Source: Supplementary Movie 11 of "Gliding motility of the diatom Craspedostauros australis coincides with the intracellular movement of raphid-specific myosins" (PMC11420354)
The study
Raphid diatoms glide on surfaces and have a longitudinal slit in the silica cell wall, the raphe, with two actin bundles beneath it. The authors tag actin and four raphid-specific myosins with GFP and compare their behaviour inside living cells with the movement of the cell.

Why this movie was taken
It is one of several recordings of cells expressing the myosin CaMyo51B fused to GFP, chosen because the cell's motility state changes during the recording. One live cell is on a coverslip, imaged by TIRF microscopy, which lights only the region close to the glass. Upper panel: composite of GFP (green) and chloroplast autofluorescence (magenta; used to track the cell). Lower panel: GFP channel alone, in grey, registered by shifting and rotating each frame so that the cell's own movement is removed; tilted dark borders come from this. Frames 100 ms apart, clock 0.0 to 30.0 s. Scale bar 5 µm.

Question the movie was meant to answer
How does the CaMyo51B-GFP signal behave within the cell, and is there any relation to the cell's movement over time?

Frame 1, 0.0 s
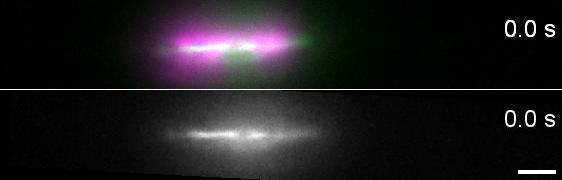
A raphid diatom glides without changing shape, because its silica wall is rigid. The leading hypothesis from other work is that myosins walk along the two actin bundles under the raphe and pull, through membrane linkers, on adhesive mucilage extruded through the slit. With the strands stuck to the glass, a rearward pull would drive the cell forward. CaMyo51B is one candidate motor. If it takes part, its GFP-tagged pool should move or redistribute along the raphe in step with gliding, pausing or reversal; a passive or cargo-carrying myosin need not.

Here the cell rests with a raphe close to the coverslip, since CaMyo51B-GFP forms a thin line about 20 µm long on the cell's long axis, where the actin bundles should lie. The two bundles are not resolved. The line dims at mid-cell, probably at the central nodule, where the raphe is interrupted. Myosin is unevenly loaded: one arm carries a long bright stretch, while the other is bright mainly near the centre and fades toward its pole. The diffuse GFP at mid-cell, between the two chloroplast regions, is probably a cytoplasmic pool around the nucleus. A single frame cannot show whether the cell is gliding or which way the myosin travels.

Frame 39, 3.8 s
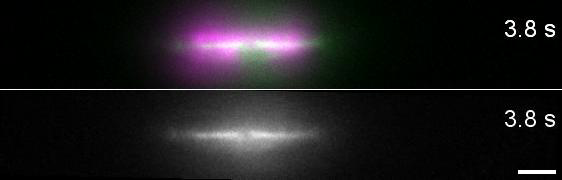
The cell creeps forward along its raphe, with the initially dimmer arm leading. The chloroplasts and the mid-cell GFP gap advance together by about 2 µm in 3.8 s. The motion is uneven: the cell almost stalls between about 1.9 and 3.4 s, then surges to over 2 µm/s by 3.8 s, its axis wavering by 2–3°. Such stuttering would fit a few adhesive strands gripping and releasing, but adhesion is not visible here.

Within the cell, CaMyo51B becomes more evenly spread. In the registered view, the bright stretch in the trailing arm breaks into patches by 0.6 s and then fades from about 2 s, while from about 3 s the leading arm gains myosin between the node and its middle. Cell displacement cannot explain this change, and uniform bleaching would not reverse the balance. Myosin may be moving along the bundles or exchanging with the cytoplasm. No patch crosses the node in this interval, and a small tilt relative to the TIRF field could contribute. So far the redistribution accompanies hesitant movement, without showing that it drives it.

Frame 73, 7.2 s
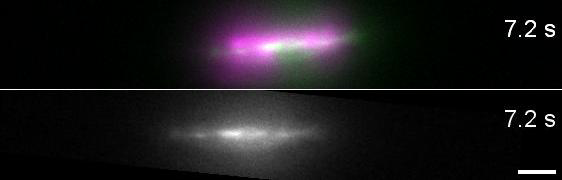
The cell glides on in the same direction and covers about 4.5 µm, twice the previous interval's distance, in fits and starts. It surges until about 4.4 s, slows below 1 µm/s until about 6.1 s, then picks up to roughly 2 µm/s while turning by about 4°.

CaMyo51B meanwhile shifts rearward inside the cell. The pool in the leading arm drifts about 2 µm toward the node at roughly 0.7 µm/s, while the cell itself advances at about 1.1 µm/s. The stretch at the node brightens, and from about 5.5 s myosin builds up just behind it; by 7.2 s the leading arm has dimmed and the inner trailing arm is brightest. A dim gap ahead of this pool also slides rearward through the inner trailing arm. This ordered hand-over fits myosin moving backward along the bundles and passing the node, although the dim node hides individual molecules.

A weaker patch midway along the trailing arm keeps its place in the cell for about a second and then fades, so not all the myosin moves together. Rearward transport is the direction expected of a motor pulling glass-anchored mucilage, but a motor walking without load would look the same.

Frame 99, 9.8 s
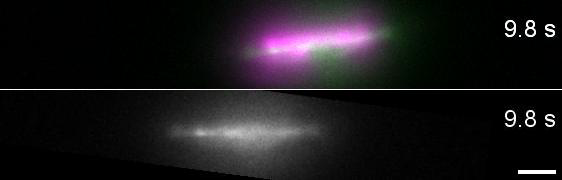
The cell glides forward another 4 µm or so without reversing. It speeds up to a peak of about 3.5 µm/s near 8.4 s, drops below 1 µm/s from about 9.1 s and almost stops at 9.3–9.6 s, its axis swinging by up to about 7° near the peak.

The CaMyo51B pool just behind the node first holds its place in the cell until about 8.5 s, while the cell advances nearly 3 µm. It then disperses, and part of it runs rearward along the trailing arm: a narrow streak leaves the pool at about 8.7 s and reaches mid-arm by 9.8 s as a compact spot, nearly 4 µm farther back, travelling at about 3.4 µm/s. A faint spot already sat at mid-arm at 7.2 s, but the continuous track between the two sites shows that myosin arrives there rather than only building up locally.

The run starts around peak gliding speed and carries on while the cell nearly halts, so myosin then moves rearward over the glass too and is not simply held by anchored strands. The axis swing at its start could alter TIRF brightness, but rocking would less readily carry a narrow spot steadily along one arm.

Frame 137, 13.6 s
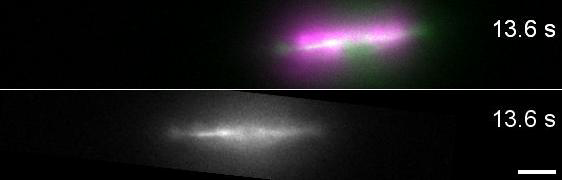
The cell keeps gliding forward, covering about 4–4.5 µm in two bursts. It reaches roughly 2 µm/s near 10.6 s and again near 12 s, slows between them, and falls below 0.5 µm/s by 13 s. Its axis swings by about 4–5° and then back. Intermittent grip and release of raphe mucilage could produce this rhythm, though the strands are not visible.

CaMyo51B keeps travelling rearward in the trailing arm. The mid-arm spot does not simply disperse: it runs on at an undiminished rate and reaches the trailing pole by about 11 s, where GFP brightens for a second or two. Myosin brightens again behind the node by 10.4 s, and mid-arm glows near its old site at 11.7 s. That stretch lights up repeatedly, perhaps because it binds myosin or because the raphe there lies closest to the glass; in this species the wall is known to allow contact only along the central half of each raphe branch [PMC13056149].

From 12.3 s a new pool appears close behind the node and shifts about 2 µm rearward, becoming the brightest part of the arm by 13.6 s. It does so while the cell slows, so myosin movement does not follow instantaneous gliding speed step by step.

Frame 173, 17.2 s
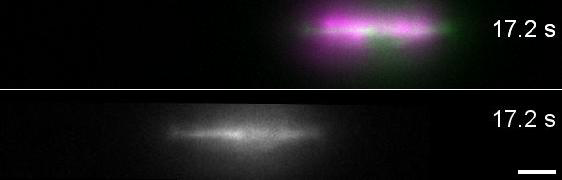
The cell keeps gliding forward, covering about 3.5 µm at roughly 1 µm/s on average. Its bursts are gentler than before, with speed varying between about 0.5 and 1.7 µm/s and no reversal. Its long axis turns by about 7° in two steps, mainly around 14.2–14.8 s and after 16.2 s.

CaMyo51B again moves rearward in both arms. The pool in the trailing arm slides another 1.5 µm or so toward the pole by 14.8 s and then largely disperses. At the same time a weaker pool in the leading arm drifts toward the node at about 0.9 µm/s, reaching it by about 16.5 s; seen briefly, this looks like an even spread through both arms. As it arrives, myosin brightens at the inner end of the trailing arm, where it is concentrated by 17.2 s. This repeats the sequence of 3–7 s, so the new pool was probably supplied from the leading arm, although fresh loading from the cytoplasm behind the dim node is not excluded.

The leading pool's rearward drift nearly matches the cell's forward speed, leaving it almost fixed over the glass. That would fit myosin coupled to anchored mucilage, but the strands are unseen. Turning could add brightness changes, yet would not readily produce a steady sliding band.

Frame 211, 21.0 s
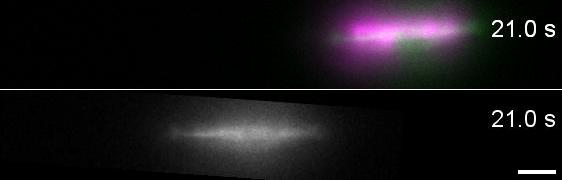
The cell keeps its forward direction and returns to burst-and-stall gliding, advancing about 3.5 µm. It creeps at 1 µm/s or less until 18.5 s, surges to nearly 2 µm/s around 18.9 s, nearly stalls from 19.4 to 20.0 s, then surges to about 2 µm/s at 20.4 s. Its axis swings by about 5° during the first surge. Uneven gripping and release of mucilage would produce this, but remains inferred.

CaMyo51B meanwhile leaves its concentrated site at the inner end of the trailing arm. The pool holds almost still in the cell through 18.5 s; from the first surge it weakens and slides rearward, about 3 µm by 21.0 s, by which time it is only a faint excess toward mid-arm. The diffuse mid-cell GFP dims much less, so bleaching alone is unlikely; the pool is both spreading along the bundle and thinning, perhaps partly by release into the cytoplasm. No new pool follows it from the leading arm, and myosin is left spread fairly smoothly through the central parts of both arms.

The second surge happens with only this thin distribution, so a burst needs no concentrated CaMyo51B pool.

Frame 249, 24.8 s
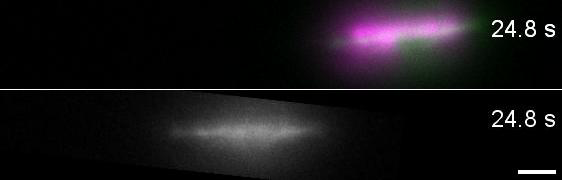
The cell has stopped. After the surge that ended the last interval, its chloroplasts and mid-cell GFP region hold position within about half a micrometre from 21.0 to 24.8 s, while the long axis pivots by only about 2–3°. This is the longest halt so far, and the first to last a whole interval. The cell may be held by adhered mucilage with little net pull, or by opposing motors in balance; neither is visible.

CaMyo51B stays along the raphe line, spread over the central parts of both arms. The faint tail of the last pool reaches mid-arm at about 21.5 s and goes no farther: it stays there and fades over the next few seconds, where the streak of 8.7–11 s had run on to the pole. No new pool appears in either arm and none slides rearward. Rearward myosin movement thus stops within about half a second of the cell, which ties transport to motility state better than pool size tied to speed. The even pattern was already forming before the halt, during a surge, so evenness alone does not mark stopping. Turnover of myosin within the steady line would be invisible here.

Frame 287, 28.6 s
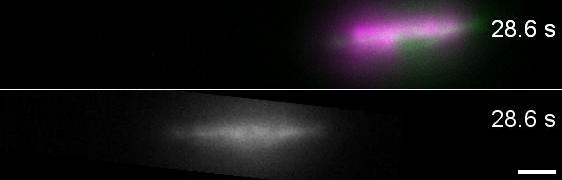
The cell stays halted: its chloroplasts and mid-cell GFP region hold position within a few tenths of a micrometre, with almost no pivoting, extending the stop to over 7 s. Adhered mucilage probably still anchors it, with net pull absent or balanced.

CaMyo51B remains along the raphe line through the central parts of both arms, fading toward the poles. Small brightness differences along the line soften, but no pool builds up and none slides along either arm. During gliding, myosin drifted rearward at roughly 0.7–1 µm/s and once at over 3 µm/s, enough to cross much of an arm in this time, so its absence here strengthens the link between myosin transport and movement. It also shows that CaMyo51B can stay at the raphe without net gliding, whether held on actin or exchanging in balance.

The link still has no proven direction of cause. The cell has also stopped swinging, so rocking in the TIRF field has ceased too, though rocking alone would not explain the earlier sliding pools.

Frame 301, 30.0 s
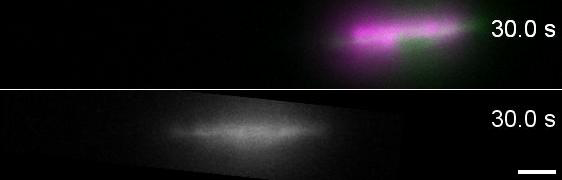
The cell stays halted to the end of the recording, its chloroplasts and mid-cell GFP region unmoved and its axis steady, so the stop lasts about 9 s. CaMyo51B keeps the same fairly even spread through the central parts of both raphe arms, with no pool forming, sliding or dispersing. The cell is probably still anchored by mucilage with little net pull, but whether the motors are idle, balanced or exchanging within the steady line cannot be seen.

Over the whole movie, CaMyo51B repeatedly moves rearward within the cell while it glides forward: twice a leading-arm pool drifts to the node and is succeeded by a pool behind it, which then slides toward the trailing pole. This movement ends when the cell stops. That ties myosin transport, with a direction opposite to gliding, to motility state rather than to instantaneous speed, and fits a motor engaged in gliding. It does not prove force generation: CaMyo51B could be carried or drawn rearward by other motors, passage of the same molecules across the dim node is inferred, and the movie contains only one lasting stop, with no restart or reversal to test the link.

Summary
Raphid diatoms have rigid silica walls and glide without changing shape. The leading hypothesis is that myosins on the actin bundles beneath the raphe pull, through membrane linkers, on mucilage stuck to the glass. Here CaMyo51B-GFP marks the raphe line throughout, with a diffuse pool at mid-cell. From 0 to about 21 s the cell advances about 22 µm in one direction, in bursts of up to about 3.5 µm/s separated by slow phases; uneven grip and release of mucilage probably sets this rhythm. CaMyo51B meanwhile travels rearward inside the cell. A leading-arm pool drifts to the node (3–6.5 s) and is succeeded by one just behind it (7.2 s), part of which runs to mid-arm (9.8 s) and on to the trailing pole (about 11 s). Another pool slides back in the trailing arm (12.3–14.8 s), and a second leading-arm pool reaches the node (16.5 s), followed by a trailing pool (17.2 s) that thins as it slides back. From about 21 to 30 s the cell halts; CaMyo51B stays along the raphe, fairly even, and no longer slides.

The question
Largely answered. While the cell glides, CaMyo51B moves along the raphe opposite to gliding (3.8–7.2, 8.7–11, 13.6–17.2, 18.5–21 s), and this ends when the cell halts (24.8, 30.0 s). Pools usually drift at about 0.7–1 µm/s, near the cell's average speed, with one run at about 3.4 µm/s. The link is to motility state and direction, not to speed moment by moment: pools pause behind the node while the cell advances (7.2–8.5 s), and the fast run continues while the cell nearly stops (9.3–9.6 s). Passage of the same molecules across the dim node is inferred. Cause is open: there is one lasting stop, without restart or reversal. Axis swings may alter TIRF brightness but do not readily produce sliding pools.

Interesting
1. Myosin flows rearward in both arms, toward the node in the leading arm and away from it in the trailing arm. If CaMyo51B walks by itself, actin should therefore have the same polarity along the whole cell, or at least one suitable bundle in each arm. Fairly sure of the direction, unsure of the reason. Test: map actin polarity, and see whether flow switches in both arms when a cell reverses.

2. Pools pause just behind the node for over a second, then move on, once at over 3 µm/s. Myosin held by glass-anchored strands should slip rearward exactly at the cell's speed, so at these times pools are either carried with the cell or outrun it. Fairly sure of the timing; whether the pause reflects loading, a docking site or a jam at the node is a guess. Test: faster imaging with labelled actin and mucilage.

3. CaMyo51B remains at the raphe through the 9 s halt, so localisation does not require gliding. Fairly sure; whether it is bound, balanced or exchanging is unknown. Test: photobleach one arm in halted and gliding cells.

